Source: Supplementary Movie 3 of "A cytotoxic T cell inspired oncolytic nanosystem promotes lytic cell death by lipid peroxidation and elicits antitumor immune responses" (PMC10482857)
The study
The authors build "TIOs", particles about 10 µm across made from macrophages that have taken up light-responsive nanoparticles and were then frozen in liquid nitrogen, so they are no longer living. TIOs are designed to attach to tumour cells through surface antigens. Under 980 nm near-infrared (NIR) light they are designed to produce reactive oxygen species and release RSL3, an inhibitor of the lipid-repair enzyme GPX4. The authors test what this does to cultured mouse tumour cells and to tumours in mice.

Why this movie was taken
It is one of six time-lapse movies of three tumour lines (4T1, CT26, EMT6), each with bound TIOs, with or without NIR. This one shows CT26 cells with bound TIOs and NIR; the partner movie is the same line kept in the dark. It is a single greyscale transmitted-light panel with no fluorescent marker. TIOs are not labelled in the frames. A scale bar is drawn but its value is not legible; no clock is printed, and the frame interval and exact timing of irradiation are not given.

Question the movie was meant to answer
Does the appearance of CT26 cells with bound TIOs change under NIR light, and if so, how and when?

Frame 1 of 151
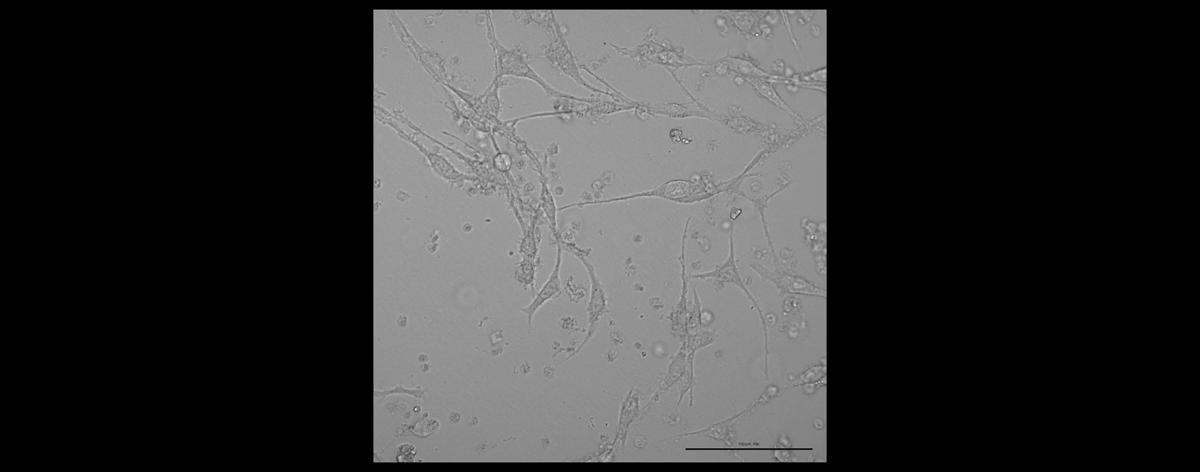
CT26 cells, a mouse colon carcinoma line, are alive-looking and firmly spread at the start: spindle-shaped bodies, some with visible nuclei, send out long thin processes that meet neighbours in a loose network. Holding that shape takes adhesion to the dish, a working cytoskeleton and an intact plasma membrane that lets ion pumps control cell volume. The membrane's polyunsaturated lipids are prone to peroxidation, and GPX4 normally reduces lipid peroxides before they spread.

The experiment attacks both sides of that balance. Under NIR, the TIOs should generate reactive oxygen species while released RSL3 disables GPX4. If lipid damage then outruns repair, ferroptosis would be expected, which in other cells often shows as retraction, rounding, swelling and membrane ballooning. Transmitted light can show such shape changes but not lipid peroxidation itself.

Many small, granular round bodies lie on the cells and on bare substrate between them. Their size relative to the cells suits TIOs, but they are unlabelled, and some may be debris or dead cells. One smooth, rounded body among the crowded processes could be a dividing or detaching cell. I see no widespread ballooning or collapse, so this serves as the baseline, although whether irradiation has begun is unknown.

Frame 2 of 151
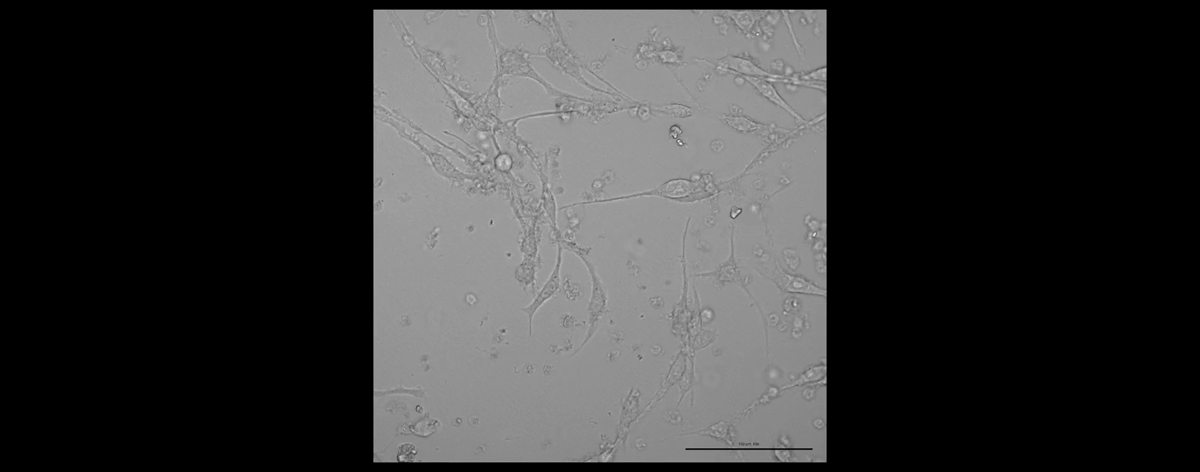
Several CT26 cells are pulling in their processes while their bodies stay attached, so the loose network begins to come apart. The cell with granular bodies clustered on it near the top contracts from a long, branched shape into two compact lumps, leaving a faint strand behind. Below it, two neighbouring spindle cells lose the processes that nearly joined them and end in blunt tips. The star-shaped cell keeps its arms, but they thin, and the branched extension that links the right-edge cell to the large spindle cell fades to thin, beaded threads.

Withdrawal like this probably means that adhesions are releasing while actomyosin tension pulls the cytoplasm inward, with the threads left as retraction fibres. Oxidative stress could drive it, but so could ordinary migration or a response to handling or heat. The scene changes about one and a half times as much as in each of the next few steps, so this gap may be longer or the dish may have been disturbed; the dark partner shows no such jump.

The response is uneven: the large spindle cell and much of the crowded network keep their shape. I see no clear ballooning, so this frame shows retraction, not established membrane failure or ferroptosis.

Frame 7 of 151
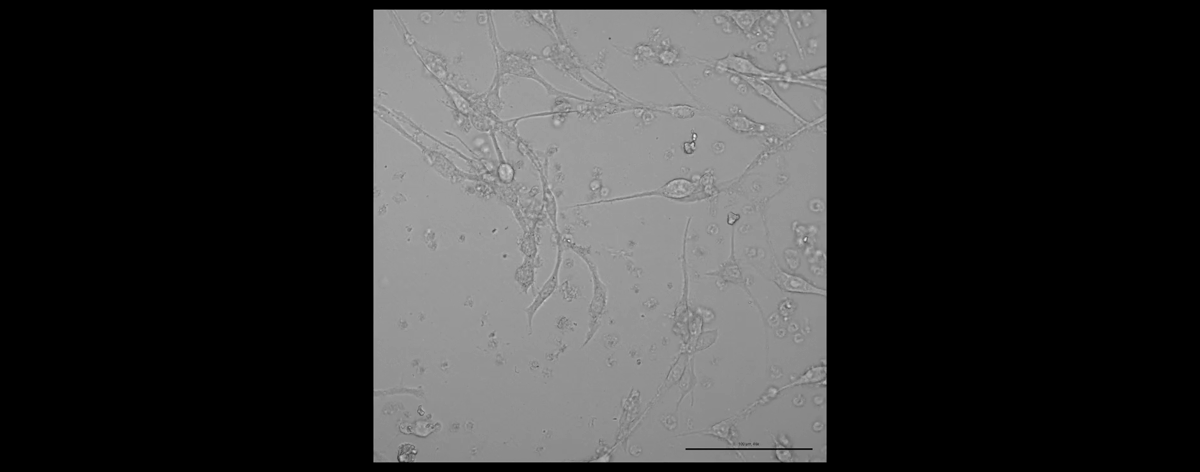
CT26 cells keep retracting, but slowly and only at their ends, so most of the network is still anchored. The large spindle cell's long process draws back slightly from its neighbour, the tail of the right-hand cell in the hanging pair shortens, and the star-shaped cell loses length from its side process. In the clustered cells below, a slender process disappears as the bodies become rounder. Tip adhesions are probably giving way under cortical tension while adhesions beneath the cell bodies hold.

The short cell above the large spindle cell becomes more compact and sharply outlined, with a small bright body at one end. That could be a local bleb or an attached particle. The smooth round cell stays round and shifts along the adjoining process; division or partial detachment remains possible.

There is still no widespread swelling or ballooning. Gradual retraction fits early stress, but also ordinary motility, and does not identify ferroptosis. Some particles drift or turn freely, so not all the round bodies are bound TIOs.

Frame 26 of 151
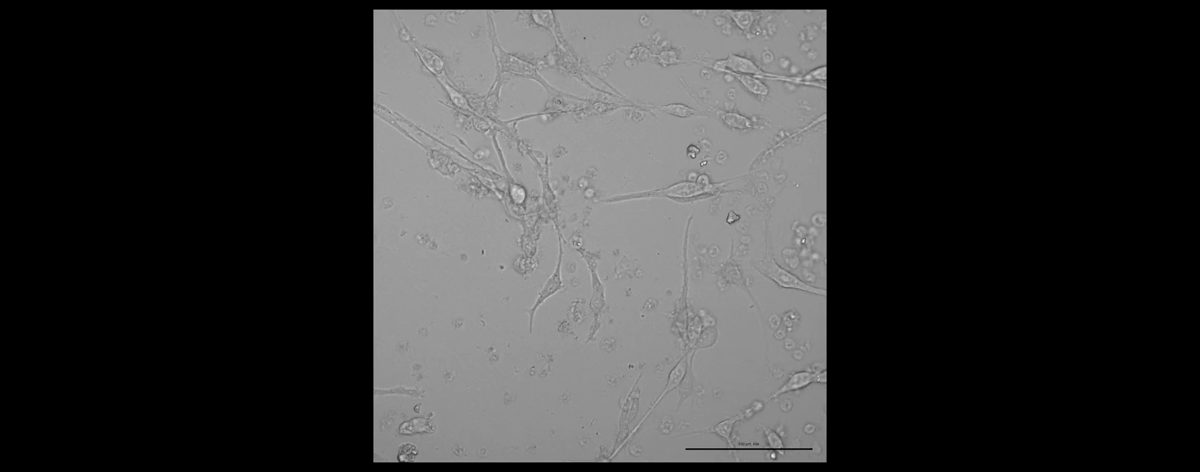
CT26 cells are still moving and remodelling, with loss of old contacts and new extension side by side, so this is not yet simple collapse. The large spindle cell's long process holds its reach for about half the interval, then shortens quickly into a thicker, blunter tail while the opposite end sends out a branched fan. That stick-then-slip pattern suggests a rear adhesion releasing under actomyosin tension as a new front forms. The lower cell of the pair beside the top-right bundle also pulls a long tail into a compact spindle, while a clumped cell near the bottom lengthens into a pointed spindle, and the hanging pair lose their contact.

The smooth round cell moves steadily away as its tether lengthens, with no cleavage, which makes division less likely than body translocation or partial detachment.

Damage may be starting locally: the star-shaped cell loses processes and contrast, and the lowest cell of the crowded column rounds up. Neither shows clear ballooning, so ferroptosis remains unproven.

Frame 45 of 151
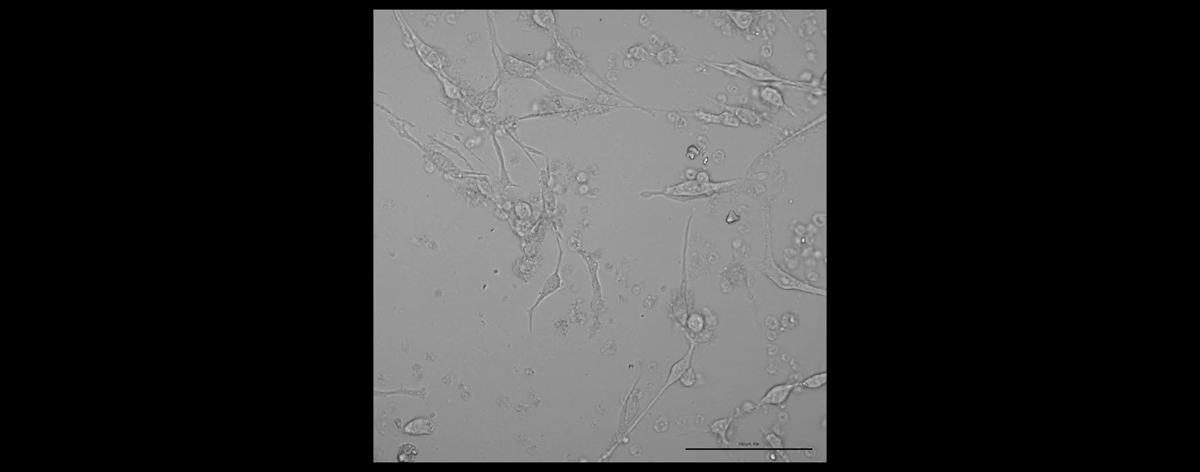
CT26 cells still generate force and move, and none yet clearly fails in volume control. The smooth round cell loses its strong refractility within about three frames early in the interval, then persists as a paler disc with visible contents. Water entry diluting its cytoplasm could do this, but the cell hardly widens and keeps a sharp outline to the end of the interval, so a change in height or flattening is more likely. The process above it stays behind with a forked foot, so what I called its tether may belong to another cell.

The long processes beside it withdraw, opening a gap, probably as adhesions release under tension. In the lower cluster one cell becomes a sharply bounded sphere, and its flat neighbour below compacts; mitotic rounding or injury could explain the sphere. The star-shaped cell loses most of its arms and fades further, which is withdrawal and not yet proof of death.

Other cells remain active: the large spindle cell's tail snaps back, then extends a thin, knobbed process, and a small spindle cell slides quickly against its neighbour. That argues against synchronous death, and ferroptosis is still unproven.

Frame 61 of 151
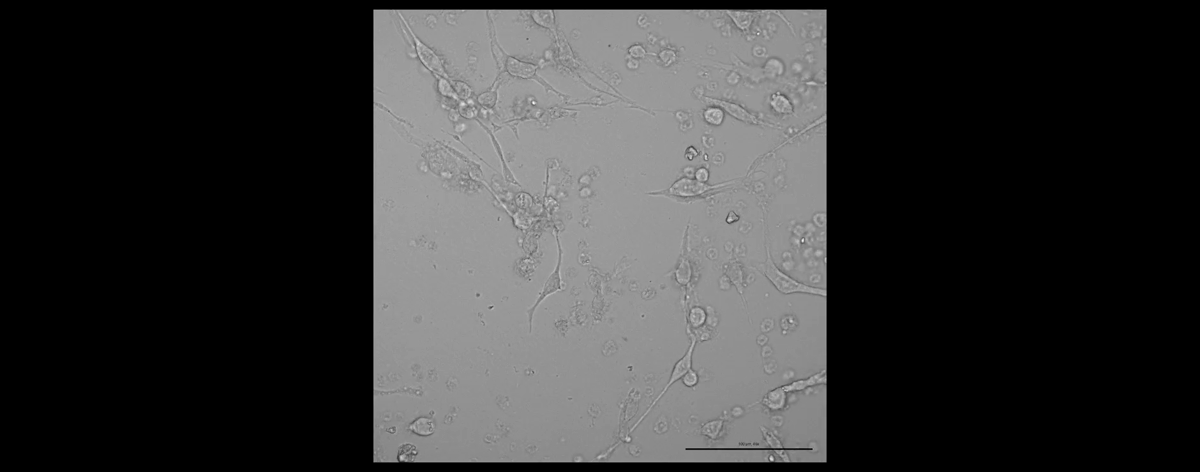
Membrane ballooning appears for the first time, while other CT26 cells contract one by one. Near the end of the interval the large spindle cell in the top-right bundle puts out a single smooth, spherical bleb from the end of a body that is still elongated. The bleb is absent in one frame, small in the next and roughly twice as wide after about three more, as the body beside it pales and flattens. Fluid and cytoplasm pushed through a detached or weakened patch of membrane would do this, and simple contraction off the dish would not.

In the pair below the bundle, one cell shortens around mid-interval and becomes a bright sphere soon after. The compact cell beside the bundle draws in its tail and its edge becomes knobbly with small blebs. Near the lower right edge, one cell rounds while its neighbour's outline turns rough. The slender cell's partner in the hanging pair fragments into faint granular clumps, and one cell on the left broadens into a pale, granular patch. Adhesion and volume control are failing, consistent with peroxidised membranes, but apoptosis or necrosis remains possible.

The earlier sphere in the lower cluster shows no cleavage, weakening the mitosis reading. The slender cell of the hanging pair hardly changes, and the large central spindle cell stays attached as its tail narrows, so susceptibility, TIO load or timing probably differs between cells.

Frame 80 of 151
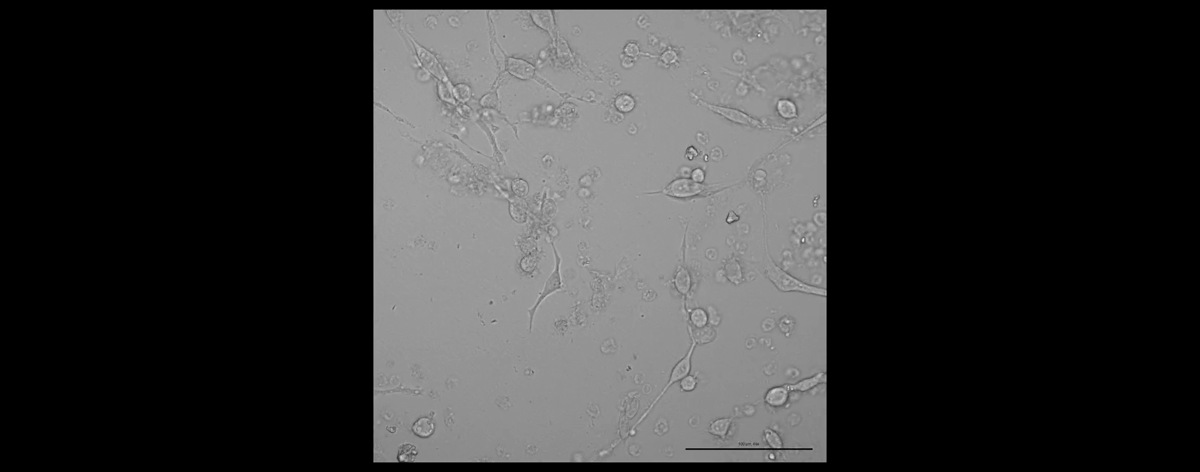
Ballooning now runs its course in one CT26 cell, while several others only contract and round off. In the top-right bundle the bleb widens and joins the fading cell body early in the interval, leaving a pale, granular disc about twice the bleb's width that keeps its place. Water entry through a damaged membrane would dilute the cytoplasm like this, as expected in ferroptosis, though other lytic deaths would too. The cell above it holds its form until near the end, then loses its contrast within two or three frames.

In the crowded cluster, the cell under the sphere goes from rough and angular to a smooth ball about a quarter of the way through, and the one beside the straight process follows as that process shortens. Both keep a sharp boundary and barely widen, so loss of adhesion under cortical tension explains them better than lysis. The star-shaped cell likewise loses its last arm and becomes compact.

The bright sphere from the pair has lost its hold on the dish. It travels toward the upper network with a particle cluster, slowing from about four-tenths of its own width per frame to less than two-tenths as the long process there shortens, so it was probably towed by a tensioned thread.

The large central spindle cell and the slender cell below the crowded cluster remain spread, so death is still asynchronous.

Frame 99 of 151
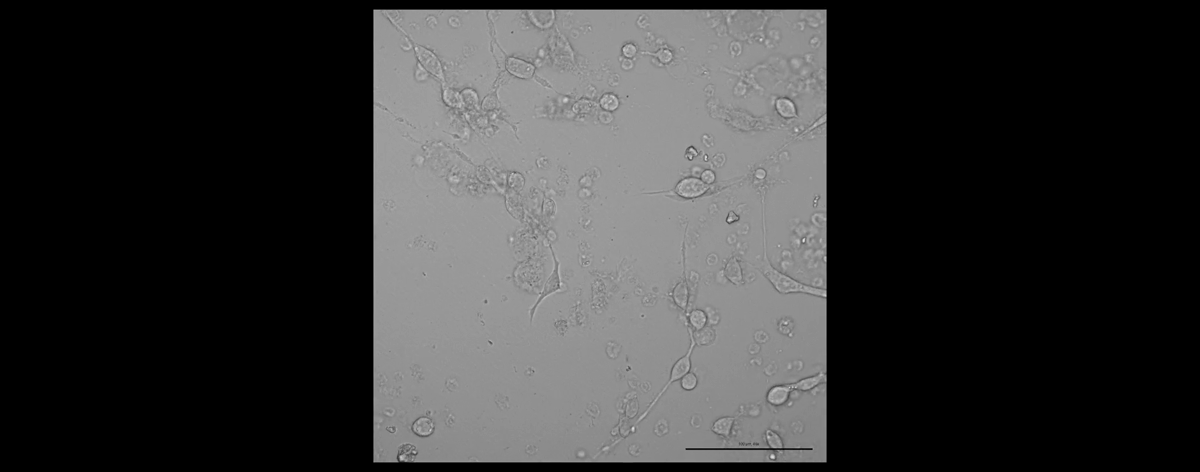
Lytic-looking collapse claims more CT26 cells, each on its own clock. Just after the interval opens, the cell above the top-right bundle swells into a broad, pale disc within a few frames. At the bottom of the crowded cluster, a contracted, bright-edged cell abruptly loses its sharp outline early in the interval, then widens into a pale, granular disc. Ion and water entry through a failing membrane would dilute and swell it this way, although flattening could also lower its contrast.

The long spindle at upper right first shortens and blunts, then turns into a broad granular patch near the end. Loss of adhesion and tension thus precedes the final collapse here, fitting accumulating damage that passes a threshold. Ferroptosis could do this, but the images cannot exclude another lytic death.

The upper network's straight process also crumples early, leaving a faint strand. The travelling sphere comes to rest beside a granular cluster before mid-interval, still round and refractile, while the process that seemed to tow it retracts well beyond it, so that thread has parted or another one did the pulling.

The large central spindle cell shortens and fattens but stays attached, the smooth ovals in the crowded cluster keep their edges, and the slender cell below it remains spread, so susceptibility still varies.

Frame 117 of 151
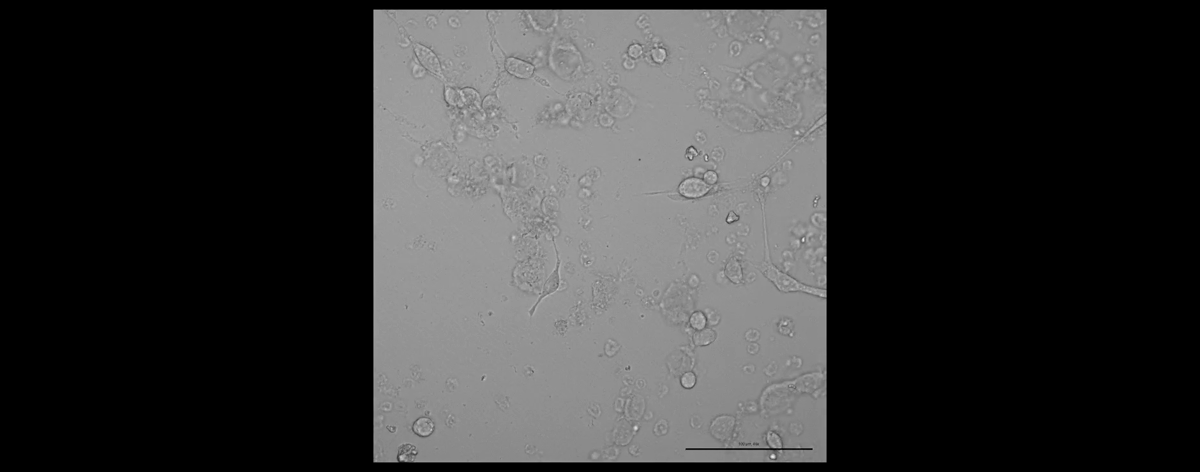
Lytic-looking death now accelerates, with about ten CT26 cells swelling into pale discs in this interval. Two cells at the top centre go first: the lower one, still a spread triangle, fills out into a large, pale balloon within about three frames. The travelling sphere, still refractile a third of the way through, then dilates to roughly one and a half times its width. Soon after, the sphere in the crowded cluster loses its bright edge and gives way to a pale balloon, and the compact body at upper right does the same. Many cells thus contract first, but contraction is not required. Since loosely held spheres have little reason to respread, water entry through a failing membrane explains this better than flattening. Smooth balloons rather than scattered fragments also argue against classical apoptosis, though ferroptosis is not separated from other lytic deaths.

In the lower central chain, the upper cell collapses within one frame, and in that same frame the spindle below starts to bleb and bead; it then drops its long process, rounds and pales. Two cells lying between them stay intact, and distant cells, including the lower-right pair, fail in the same interval, so independent thresholds fit at least as well as spread by contact.

The large central spindle cell, now oval, and the spread cell at the right edge hold their shape; the slender cell below the cluster only shortens its lower tip.

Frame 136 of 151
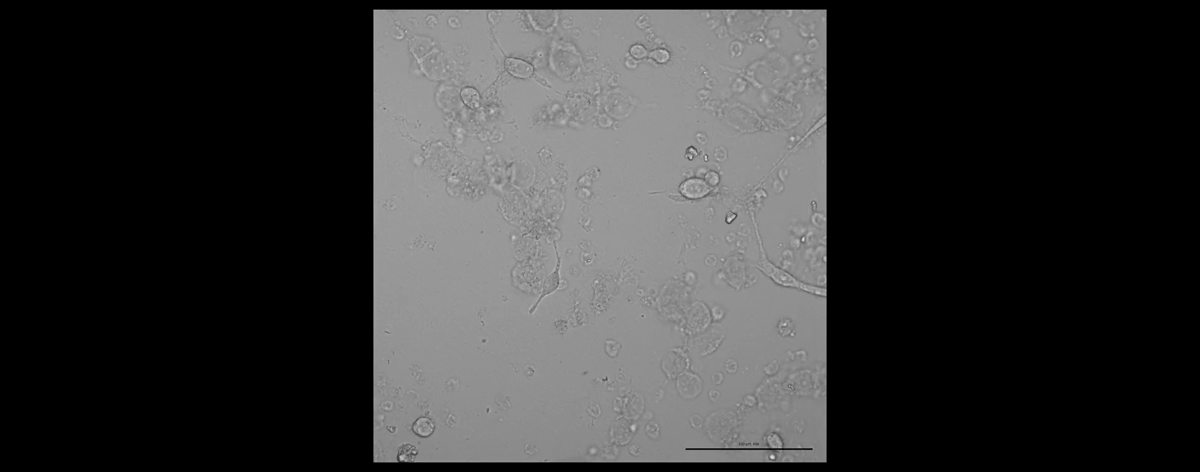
Membrane failure now takes most of the remaining contracted CT26 cells. In the crowded cluster, the two smooth cells that had kept sharp edges since they rounded widen into pale discs early in the interval, showing how long a contracted cell can hold before it leaks. In the lower central chain, the paler cell of the touching pair swells first, its refractile partner dilates into a pale disc soon after, and the sphere below follows about two-thirds of the way through, losing its bright edge within one frame. Each holds its form, then changes quickly, as expected if water rushes in once ion pumps can no longer offset the leak. The swollen bodies persist as pale remains with granular contents.

At upper left a small rounded cell is lost first, then one clustered cell balloons, then the spindle above widens into pale lobes directly from its elongated shape. The cell between the first two stays sharp-edged although it touches both. Such local runs could mean death passing between cells, as shown for ferroptosis across touching membranes (PMC11947162), but the spared neighbour fits poorly with simple contact spread, and shared TIO dose would also fit.

The former star-shaped cell, compact for most of the movie, gives way only at the end. Its spread neighbour at the right edge survives, though its long process shortens as the far anchor crumbles into granules. The slender cell and the oval central cell still hold, so tolerance varies; ferroptosis remains unproven.

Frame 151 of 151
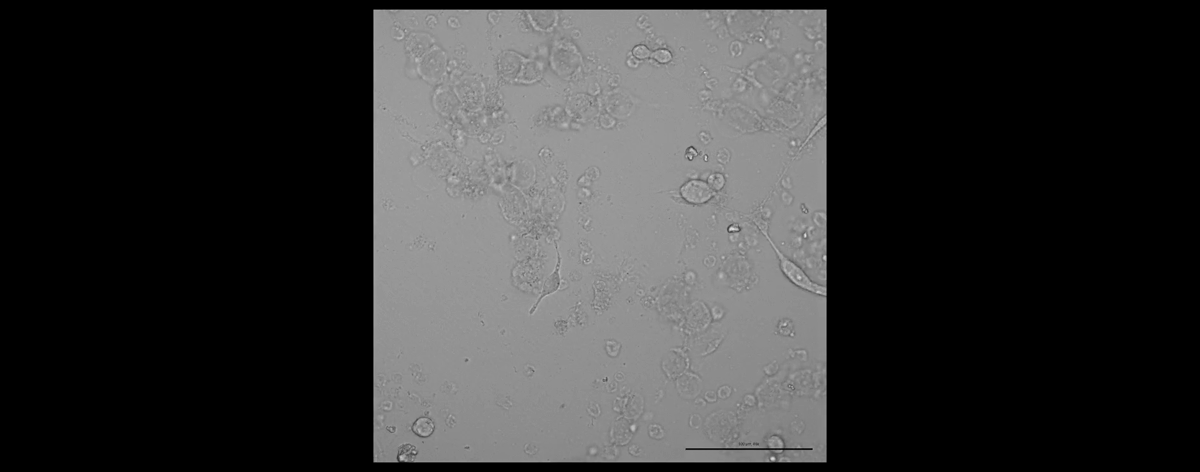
Membrane failure reaches the last two contracted CT26 cells at upper left. The oval cell, still holding thin processes, abruptly widens into pale, granular lobes just before mid-interval. The sharp-edged neighbour in the adjacent cluster swells shortly afterwards, although it had been touching dead cells for much longer. The speed again fits water entry after a leak outruns ion pumping. The upper-left sequence is compatible with damage passing between neighbours, but that delay weakens the case for simple contact spread.

The spread cell at the right edge still resists: its body slides away from the crumbling anchor and thickens as its process straightens, probably through retained actomyosin tension. The central oval cell loses its thin side process but keeps a sharp boundary. The slender cell barely changes. Several fully rounded cells also keep bright, sharp edges to the end: one at lower left, one at the lower right edge, and two joined by a short bridge near the top. Rounding therefore does not lead at once to lysis, although a sharp edge does not prove that a cell is viable.

The movie therefore ends with widespread, asynchronous lytic-looking death and a minority of cells with intact outlines. The dark partner keeps its spread network to its last frame, which ties the collapse to the NIR condition; ferroptosis is plausible, but linking it to lipid peroxidation needs molecular tests.

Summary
CT26 cells keep their spread shape through adhesion, cytoskeletal tension and an intact membrane that allows ion pumps to control volume. NIR-activated TIOs are designed to oxidise membrane lipids while RSL3 blocks their GPX4-dependent repair. With no clock, I time events by frame.

At frame 1 the cells form a spread network. Retraction begins by frame 2, in the largest single step of the movie, but through frames 26-45 cells still migrate and extend processes. Between frames 45 and 61 many round or contract, and at frame 57 the first clear balloon emerges as a bleb from a still-elongated cell, which is a pale disc by about frame 65. More cells swell from frame 80, most between about 100 and 136: each changes within a few frames into a broad, pale disc with granular contents, probably as water enters faster than ion pumps can compensate. Many contract first and then hold a sharp edge for tens of frames; others swell directly from a spread or elongated shape. By frame 151 pale remains dominate. The slender cell below the crowded cluster and the right-edge cell stay elongated, while the large central spindle cell, oval by frame 117, and several small round cells keep a sharp boundary.

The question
The movie, with its dark partner, answers most of it. The cells change from spread (frame 1), to retracting but motile (2-45), rounding with the first balloon (45-61), then asynchronous ballooning (61-151), most widespread at about 100-136. In the dark partner CT26 cells with bound TIOs keep a spread, moving network to frame 151, with only a few round bodies; frame-to-frame change there stays roughly steady, while under NIR it falls to about a third. Smooth swelling with persistent remains favours lytic death over classical apoptosis and is compatible with ferroptosis.

The limits are that these are two single fields, irradiation timing is unknown, and TIO binding cannot be verified for individual cells under NIR. NIR without TIOs is still needed to exclude heat or light damage. Identifying ferroptosis needs lipid-peroxidation measurements and rescue by ferrostatin-1.

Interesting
1. Cells die over a wide range of times, and the slender cell loses only part of one process while the crowded cluster beside it collapses. TIO dose, antigen level or antioxidant capacity could differ. I am confident of the variation, not its cause. Labelled TIOs, a lipid-peroxidation probe and a viability dye could relate each cell's load to its time of death.

2. Contraction and swelling seem separable. Two cells in the crowded cluster round by about frame 70 but swell only near 117-121, and round cells at lower left and in a bridged pair near the top never swell; other cells balloon without rounding. Adhesion loss may therefore not commit a cell to prompt lysis. Confidence is fairly high for the shapes, lower for viability. Blocking myosin, or adding osmoprotectants, while recording dye entry would test this.

3. Upper-left neighbours die in a local run between frames 121 and 147. Death could pass between contacting cells, as shown for ferroptosis elsewhere (PMC11947162), but shared dose is equally possible, and the cell touching the first two to die is the last to swell. Confidence is low. Irradiating a small region and tracking death beyond it, with and without ferrostatin-1 added after irradiation, would help separate them.

